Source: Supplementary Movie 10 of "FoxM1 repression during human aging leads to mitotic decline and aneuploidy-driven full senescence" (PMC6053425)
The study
The authors use skin fibroblasts from human donors of different ages, from newborn to over 80, to examine how cell division, chromosome number errors and senescence (lasting loss of the ability to divide) relate to ageing.

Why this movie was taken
It is one of several in which single dividing cells and their daughters were followed for days, then fixed and stained in place. Cells are dermal fibroblasts from an 87-year-old donor expressing H2B-GFP, which marks chromatin (grey). Widefield, 20x dry objective, one image every 5 min for 72 h; the printed clock appears to be hours:minutes and starts at -60 min. One tracked cell, later one of its daughters, is marked with an asterisk. The last frame is the fixed, stained field: SA-b-Gal activity (green), p21 (blue) and 53BP1 (red), all used as senescence markers; other cells there are numbered 1 to 5. The scale bar in the matching figure frames is 30 µm; the movie's own bar is not labelled.

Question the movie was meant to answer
How does the marked cell divide, what does the followed daughter do afterwards, and does it carry senescence markers at the end?

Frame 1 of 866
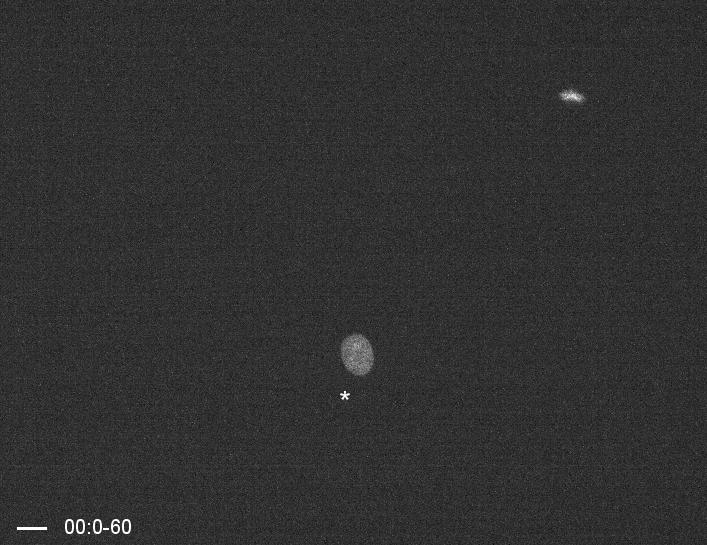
These are dermal fibroblasts from an 87-year-old donor, and H2B-GFP sits in their nucleosomes, so we follow chromatin only; cell bodies, spindle and nuclear envelope are unlabelled. In a normal division the chromosomes condense, the envelope breaks down, and spindle microtubules capture the kinetochores and align the chromosomes. The spindle checkpoint holds back anaphase until kinetochores are attached, though it can miss one chromatid pulled toward both poles. Such a chromatid may lag and end up in a micronucleus. In other work, mis-segregation and the DNA damage that can follow activate p53, which induces p21, blocks CDKs and can lead to lasting arrest. By following one daughter for days and then staining it for SA-β-Gal, p21 and 53BP1, the experiment links how a cell was born to its fate.

The marked cell has not yet entered visible mitosis: its chromatin fills a smooth, oval nucleus quite evenly, with no resolved condensed chromosomes. The clock starts at -60 min, so it is probably in late G2, but H2B-GFP alone cannot show that. A distant neighbour has packed its chromatin into a short, bright bar, most likely a metaphase plate seen edge-on, although a shrunken dying nucleus cannot be excluded from one frame.

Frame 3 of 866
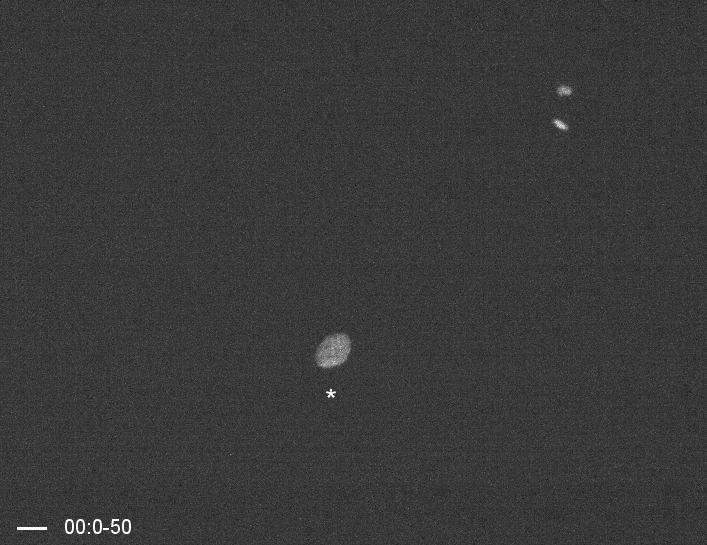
The distant neighbour has passed through anaphase: its single chromatin bar is now two compact masses about three-quarters of the marked cell's nuclear length apart, which settles that the bar was a metaphase plate and not a dying nucleus. In general, once the spindle checkpoint is satisfied, APC/C triggers securin and cyclin B destruction, separase cuts cohesin, and the spindle pulls the sister chromatids apart. All of this fitted within 10 min. The masses are still dense, so this is late anaphase or telophase. No chromatin is visible between them, though a small lagging chromatid could be missed at this resolution. The two masses differ in shape and brightness, probably from tilt or focus.

The marked cell is still before visible mitosis, with a smooth oval outline and no resolved chromosomes. Its nucleus has turned and moved, which could reflect cell migration, motor-driven nuclear rotation, or the cell starting to retract before division; H2B-GFP cannot separate these.

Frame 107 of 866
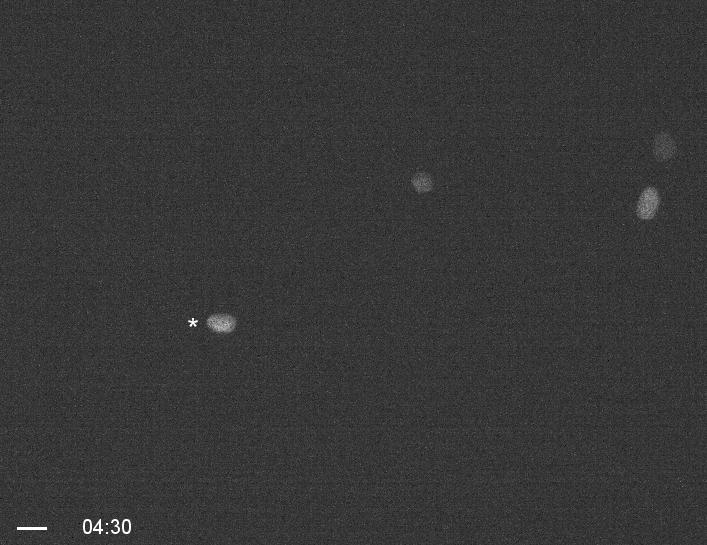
The marked cell completes mitosis, and its daughters return to interphase. Its nucleus is still a filled oval at -00:10; the labels put nuclear envelope breakdown at 00:00, with the chromatin already condensed, so late G2 was a good guess. At 00:10 the chromosomes form a ring with a hollow centre, probably a prometaphase ring around the forming spindle seen end-on. At 00:20 they are a compact, lobed cluster, probably late in congression or a tilted plate, and by 00:30 they have split into two masses. That half hour shows the checkpoint was satisfied without a long arrest.

No lagging chromatid or micronucleus is resolved, though a small one could be missed and one mass looks out of focus. By 01:00 to 01:30 each daughter carries about half of the mother's H2B-GFP, and the two differ by under 5%. That argues against grossly unequal segregation but could not detect one misplaced chromosome. Both daughters dim and enlarge as chromatin decondenses into rebuilt nuclei. The followed daughter's nucleus is lobed at 01:40 and a smooth oval by 04:30, so it is presumably in G1 or arrested. Its cell migrates several nuclear lengths away by 02:50 and then back past the midpoint, while its sister, traceable without a gap, speeds off in the opposite direction and becomes the brighter nucleus near the neighbour's two dim daughters. Senescence cannot be judged yet.

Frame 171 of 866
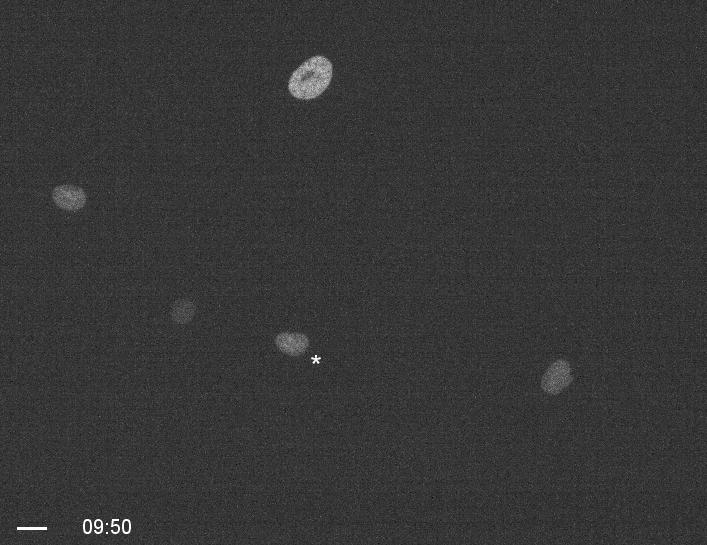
The followed daughter stays in interphase while its cell makes a long run and doubles back. After a slow drift to 06:20, its nucleus travels seven to eight nuclear lengths by 08:20, then returns nearly five by 09:50, covering up to one and a half lengths in 10 minutes. Neighbours travel in other directions, so stage drift alone cannot explain this. The movement probably reflects actin-driven protrusion and repolarisation in a sparse culture, with the cytoskeleton carrying the nucleus along. Migration needs no cell-cycle progress, so it does not tell a cycling cell from an arrested one.

As the cell reverses, between 08:20 and 08:40, its nucleus loses about a sixth of its area and brightens by about as much or more, then flattens again by 08:50. Because total signal barely changes, the nucleus probably thickened or tilted while the cell body contracted to swap front and rear. Over the interval it is otherwise broader and dimmer than at 04:30, as expected from respreading. No micronucleus is resolved.

The sister's nucleus now has a notch in its edge, perhaps a fold formed during movement. A neighbour that has moved fully into view has about twice the nuclear area and four times the H2B-GFP of the followed daughter, with a chromatin-poor gap, probably nucleolar. Higher DNA content, stronger expression or senescence could each contribute.

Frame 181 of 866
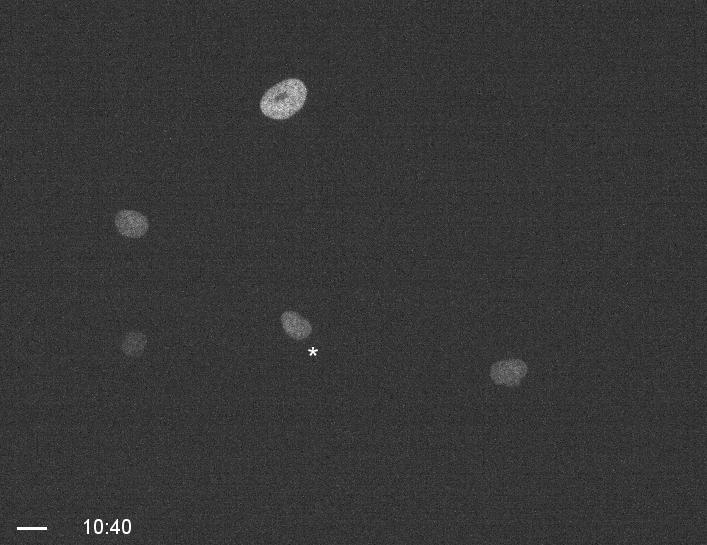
The followed daughter is still in interphase about ten hours after its birth, and its cell appears to pause and then reorient. Its nucleus stays almost in place until about 10:20, then over the next 20 minutes it turns by a few tens of degrees and shifts by about half its length. That probably reflects the cell choosing a new migration axis, with actin and microtubule-linked forces turning the nucleus, although the unlabelled cytoskeleton leaves this a guess. Its chromatin stays evenly spread, with no condensation and no resolved micronucleus. A cycling fibroblast could still be in G1 at this age, so this does not suggest arrest.

Neighbours migrate more, two of them about two nuclear lengths in different directions. The probable sister's nucleus also moves and rotates while keeping a slightly uneven outline. The large bright nucleus keeps its chromatin-poor gap as it travels, which favours a nucleolus over a passing fold. It is moving too, so size and motility alone do not reveal senescence.

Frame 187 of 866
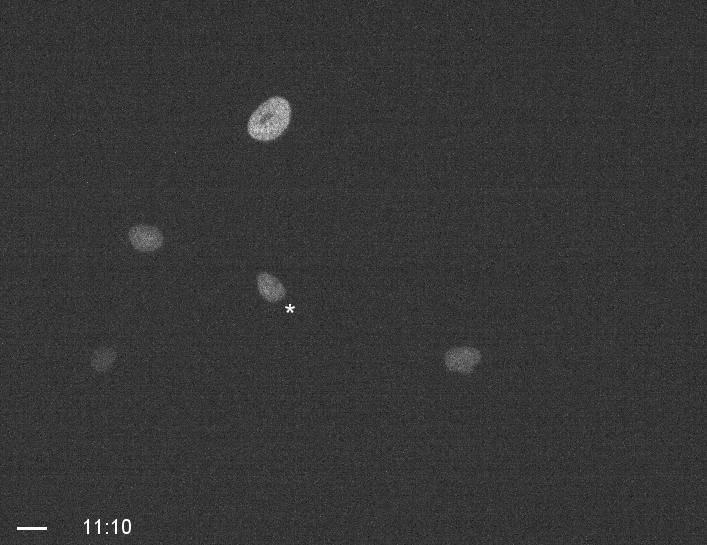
The followed daughter has now set off along a sustained course, which supports the earlier guess that its turn was a change of migration axis. Over 30 minutes its nucleus travels a little more than one nuclear length at a fairly steady rate, soon settling roughly along its own long axis. That is what a polarised fibroblast would produce, probably with actin protrusion and adhesion at the front, and actomyosin and nucleus-cytoskeleton links drawing the nucleus along. Its chromatin stays evenly spread, with no condensation or resolved micronucleus, so its cell-cycle state remains open.

The probable sister is about as motile, also covering more than a nuclear length. The lobe and notch on one edge of its nucleus have become clearer. They may reflect uneven cytoskeletal force on a pliable envelope, or a shape defect left from mitosis; H2B-GFP cannot tell these apart. The large bright nucleus moves only about half its length and keeps its chromatin-poor gap, while the dimmest nucleus moves quickly and then nearly stops.

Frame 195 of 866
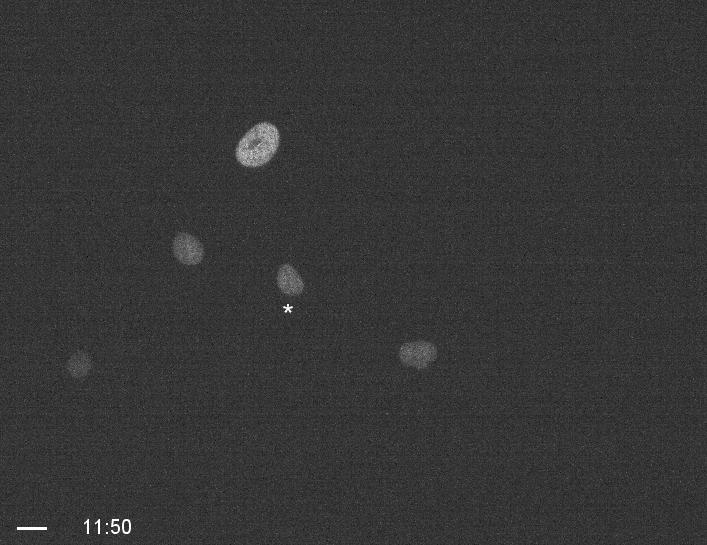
The followed daughter has slowed and curved off its course, so the sustained run I described was brief. Its nucleus covers only about two-thirds of its length in 40 minutes and changes heading around 11:30, then moves more across its long axis than along it. The axis turns only a little. This would fit the cell building a new protrusion to one side, with the nucleus pulled along before it realigns, but the leading edge is unlabelled. Its chromatin stays evenly spread, so it remains in interphase with no resolved micronucleus.

The probable sister keeps a steady course, covering more than one nuclear length toward the followed cell. The notch in its nucleus looks shallower by 11:50, which weakly favours a pliable envelope over a fixed mitotic defect, although its signal is faint. Another neighbour speeds up toward the followed cell as its nucleus rotates, while the dimmest resumes moving away. Such divergent paths argue against stage drift. The large nucleus keeps its presumed nucleolar gap.

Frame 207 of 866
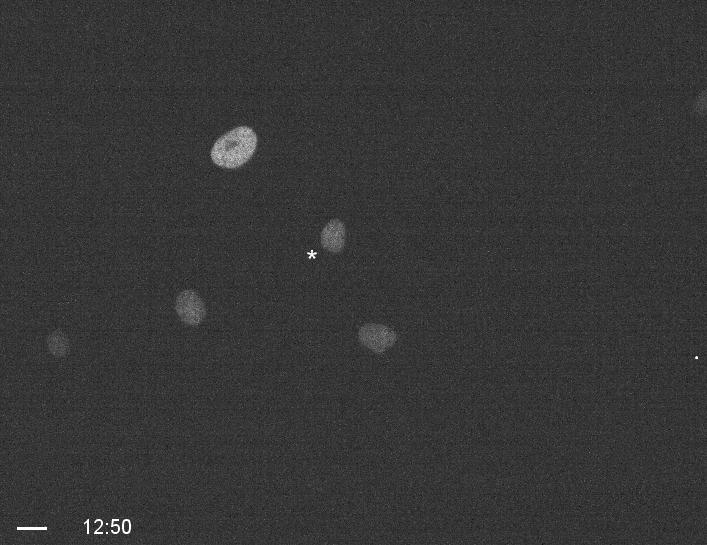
The followed daughter starts a new run, and this time its nucleus gradually realigns. It barely moves until 12:00, then speeds up and covers almost two nuclear lengths by 12:50, while its long axis turns a few tens of degrees toward the direction of travel. This supports the earlier guess that the nucleus is pulled along before it realigns, probably because traction and cytoskeletal links to the envelope follow a newly dominant leading edge. Chromatin stays evenly spread, with no resolved micronucleus, so interphase continues and the cell-cycle state is still open.

The probable sister moves about one nuclear length, then nearly stops by 12:40. Its lobe is clear again, so I gave the shallower notch too much weight: the deformity may be lasting, though its origin is unresolved. The neighbour that had approached now migrates away, and the dimmest reverses course twice. The large nucleus lingers, then shifts about half its length, keeping its presumed nucleolar gap. Such stop-and-go, independent movement fits fibroblasts that repolarise repeatedly in sparse culture.

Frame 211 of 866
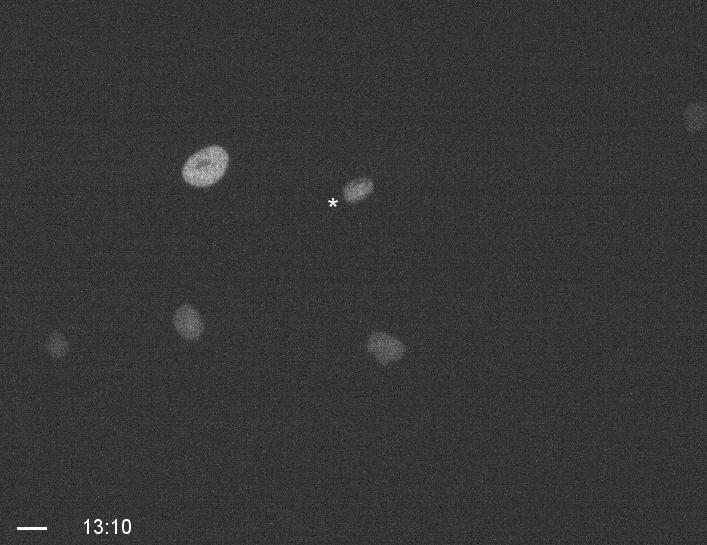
The followed daughter surges forward, and its nucleus seems to be slightly squeezed or tilted as it goes. It moves under half a nuclear length by 13:00, then about one full length in the next 10 minutes. In that fast step its long axis swings by roughly 45 degrees, and its outline becomes about 7% smaller and correspondingly brighter, leaving total H2B-GFP almost unchanged. In other fibroblasts, sudden release of rear adhesions lets actomyosin pull the tail in and throw the nucleus forward; that is my best guess here. A less spread cell would let the nucleus thicken, stacking more H2B-GFP per area, though tilt could do the same. The change is much smaller than the one at the 08:30 reversal. No condensed chromosomes are resolved, so this is not evidence of mitosis.

The axis has swung past the direction of travel, so the realignment I described was only transient; it may precede another turn.

The probable sister creeps less than half a length and keeps its lobe, while the large nucleus travels steadily the other way.

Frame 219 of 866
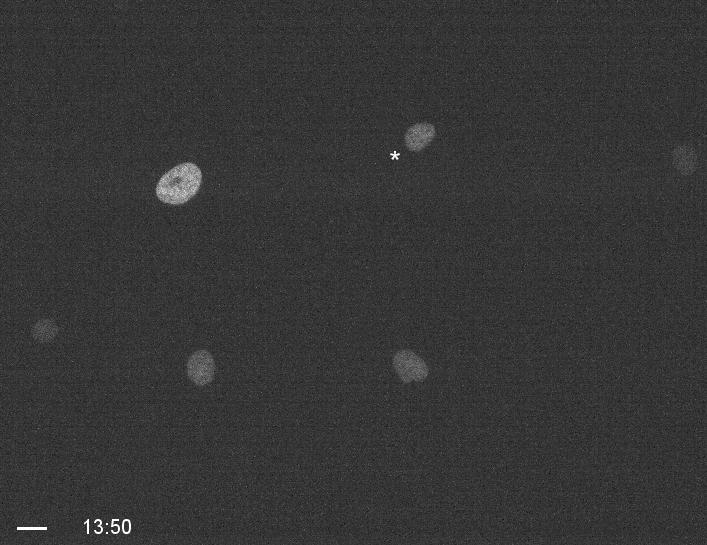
The followed daughter finishes its surge and flattens again, which strengthens the view that its nucleus was only briefly squeezed or tilted. The nucleus travels more than one length between 13:10 and 13:20, then slows to about half a length or less per 10 minutes on much the same course. As it slows, it becomes rounder and dimmer by 13:20 and stays that way. This is what a cell would do if its tail had released and the body then respread, with the flattening nucleus holding less H2B-GFP per area; focus remains an alternative. Such quick reversal also argues against mitotic entry.

Its long axis now lies roughly along its path, so the earlier swing probably did precede a turn.

The probable sister drifts less than one length, its nucleus rotating with the uneven edge persisting, which favours a lasting deformity. The large nucleus keeps its presumed nucleolar gap and moves steadily away from the followed cell. The followed daughter remains in interphase, with no resolved micronucleus; arrest cannot be judged.

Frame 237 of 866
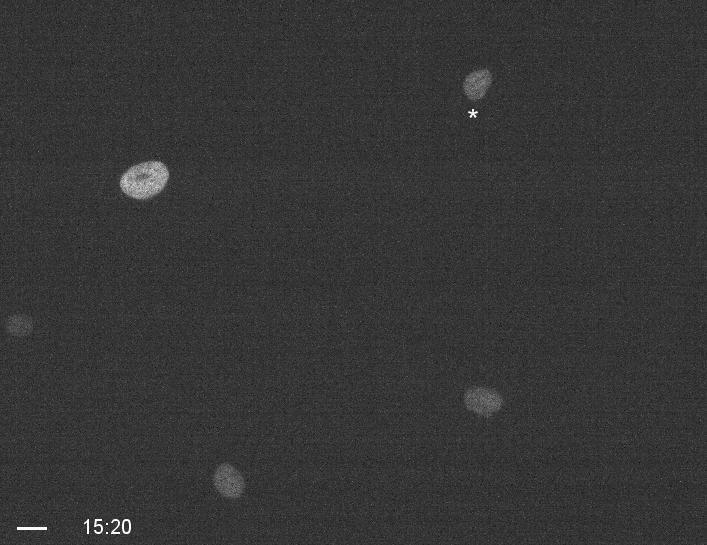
The followed daughter makes another burst, stalls and then repolarises, still in interphase about 15 hours after mitosis. Its nucleus jumps about one and a half lengths by 14:00, slows, and barely moves from 14:20 to 15:00. It then covers more than one length by 15:20, roughly at right angles to the first burst. Its area falls by about 7% through the first burst, is smallest as the cell brakes at 14:10 to 14:20, and recovers in the pause, so the flattening I described was not lasting. As at the 08:30 reversal and the 13:10 surge, a slimmer nucleus accompanies fast movement and turning. The second burst brings no such narrowing, so the link is loose; tail release followed by respreading remains a guess. Chromatin remains evenly spread, with no resolved micronucleus.

The probable sister migrates more steadily, about two lengths in 90 minutes. Its notch is hard to see by 15:20, so whether that deformity is lasting is open again. Another neighbour travels about three lengths, and a dim one leaves the field. The large nucleus reverses part of its path while keeping its presumed nucleolar gap. Vigorous migration still says nothing decisive about arrest.

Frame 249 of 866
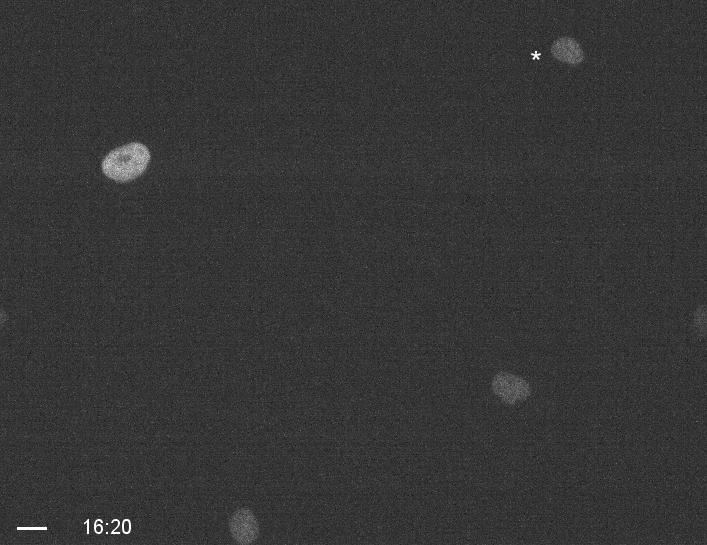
The followed daughter swings its migration path through a wide arc, and this time its nucleus turns with it. It slows to about half a nuclear length per 10 minutes after 15:20, then jumps more than one length between 16:00 and 16:10 before slowing again. Its long axis rotates gradually by roughly 90 degrees, broadly tracking the path. This looks like smooth steering, probably by gradually shifting protrusion and traction, and differs from the earlier turns where the nucleus realigned late or overshot. The nucleus looks somewhat broader after the jump, which fits respreading, though the change is small. Its chromatin remains evenly spread, with no resolved micronucleus, so the cell is still in interphase.

The probable sister moves less than one length and its lobe is visible again, so its apparent loss at 15:20 was probably a matter of view or noise. One dim neighbour reverses and leaves as another enters opposite. The large nucleus moves only about half its length and keeps its presumed nucleolar gap.

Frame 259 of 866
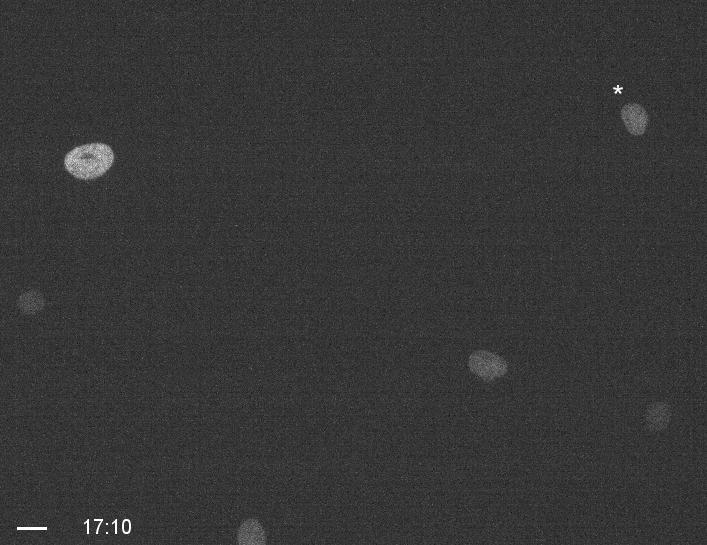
The followed daughter keeps steering, its nucleus turning with its path, which supports the earlier reading of smoothly shifting protrusion and traction. Over 50 minutes it travels about three nuclear lengths without a pause, slowing to roughly half a length by 16:40 and then holding a similar pace. Its heading and long axis each swing by about 40 degrees. With no burst or late snap into line, the cell may be bringing its rear along continuously rather than releasing it suddenly, though the rear is unlabelled. Its chromatin stays evenly spread, with no resolved micronucleus, 17 hours after envelope breakdown, so it remains in interphase; cycling versus arrest is still open.

The probable sister moves almost one length, then nearly stops after 16:40, keeping its lobe. The large nucleus advances steadily about three-quarters of its length, and its presumed nucleolar gap looks more slit-like, perhaps from slight stretching or focus. Dim neighbours move inward from opposite edges, so I called one gone too soon.

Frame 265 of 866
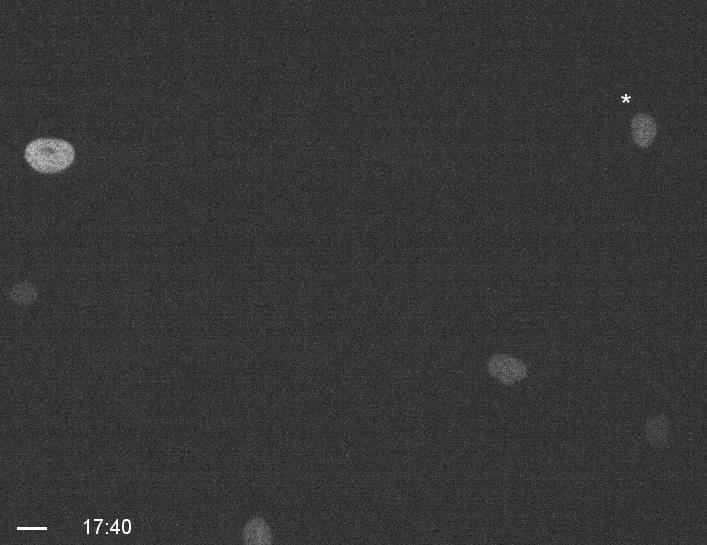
The followed daughter brakes sharply, ending its steady run. After about three nuclear lengths in the previous 50 minutes, its nucleus covers less than half a length in 30 minutes, slowest around 17:20 to 17:30. Its long axis still turns slightly while its path does not follow, so the coupling of axis to path that I described has loosened. Probably no protrusion now dominates and traction is more balanced, although the cell edges are unlabelled. Its nucleus keeps about the same size and brightness, so this slowdown brings no visible respreading. Its chromatin stays evenly spread, with no resolved micronucleus; interphase continues and a pause is not evidence of arrest.

The probable sister has resumed a slow advance of about half a length, its lobe less distinct by 17:40. The large nucleus speeds up, with its long axis rotating into its path, as in a cell polarising. Its presumed nucleolar gap has lost contrast but persists, perhaps through tilt or focus. Its increasing speed again shows that nuclear size does not predict immobility here.

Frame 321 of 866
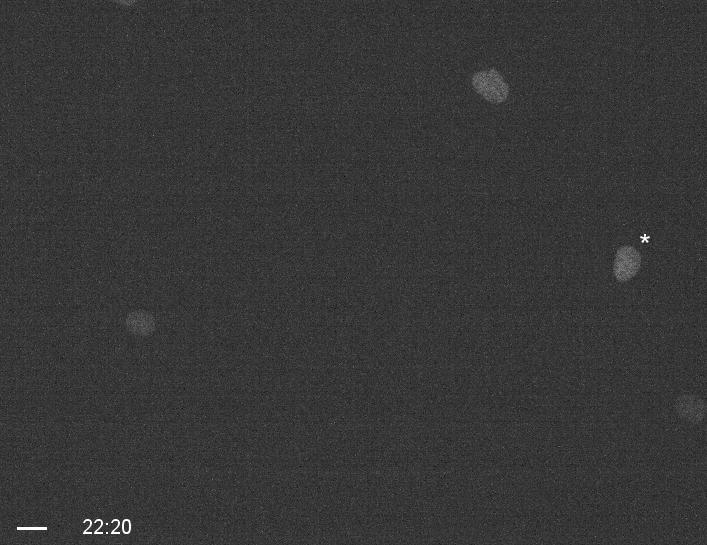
The followed daughter settles into a slow, persistent migration after braking: its nucleus covers about five lengths in 280 minutes, a small fraction of its earlier running speed, with no large jump between samples up to an hour apart. Its path curves gently and its long axis tilts over with it, so axis and path are loosely coupled again. Probably one weak protrusion dominates and slowly shifts, perhaps with stronger adhesion or less actomyosin pull; the cell edges are unlabelled. Chromatin stays evenly spread, with no resolved micronucleus. At 22 hours it could be in G1, S, G2 or arrested, since H2B-GFP does not report replication directly.

The probable sister shows the contrast: it stays almost still until 18:20, then runs past the followed cell in the opposite direction, fastest between 19:20 and 20:00, and slows again. Its nucleus turns into its path while keeping an uneven edge, favouring a lasting deformity. The large nucleus, already speeding up near the edge, is gone by 18:20, probably by migrating out, so its fate is lost.

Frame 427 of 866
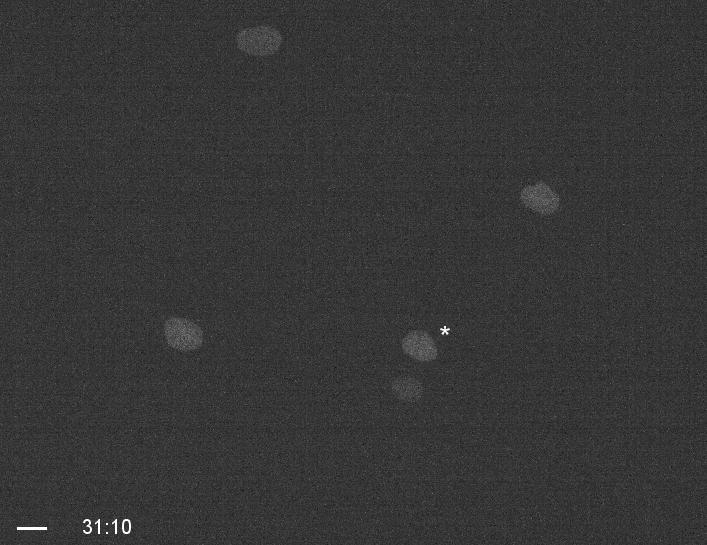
The followed daughter is still in interphase 31 hours after envelope breakdown and keeps migrating slowly. Its nucleus covers about eight lengths in nearly nine hours, with stops and starts: between 26:40 and 28:20 it slows, turns back on itself and ends less than half a length from where it began, then leaves quickly at a sharp angle to its old course. Its long axis swings over with the turn, so a new protrusion probably became dominant. It shows no condensation, second nucleus or resolved micronucleus. Its nuclear area has crept up by about 15% since roughly 12 h, which fits a flatter, more spread cell, growth without division, or both. Many cycling fibroblasts take roughly a day or more to divide, so slow cycling, quiescence and arrest all remain possible.

Since 22:20 its nucleus has dimmed by about a seventh, while total signal fell by only about 5%, so flattening explains much of the dimming. The sister loses about a tenth of its total signal without spreading, so bleaching or falling reporter level also contributes; a newly arrived neighbour does not fade.

A dim neighbour migrates about eight nuclear lengths toward the followed cell, and both slow as their nuclei come close, perhaps because their unlabelled edges touch and restrain protrusion.

The probable sister also stays in interphase and moves mainly between 23:50 and 25:20. Its lobe persists throughout, strengthening the case for a lasting deformity.

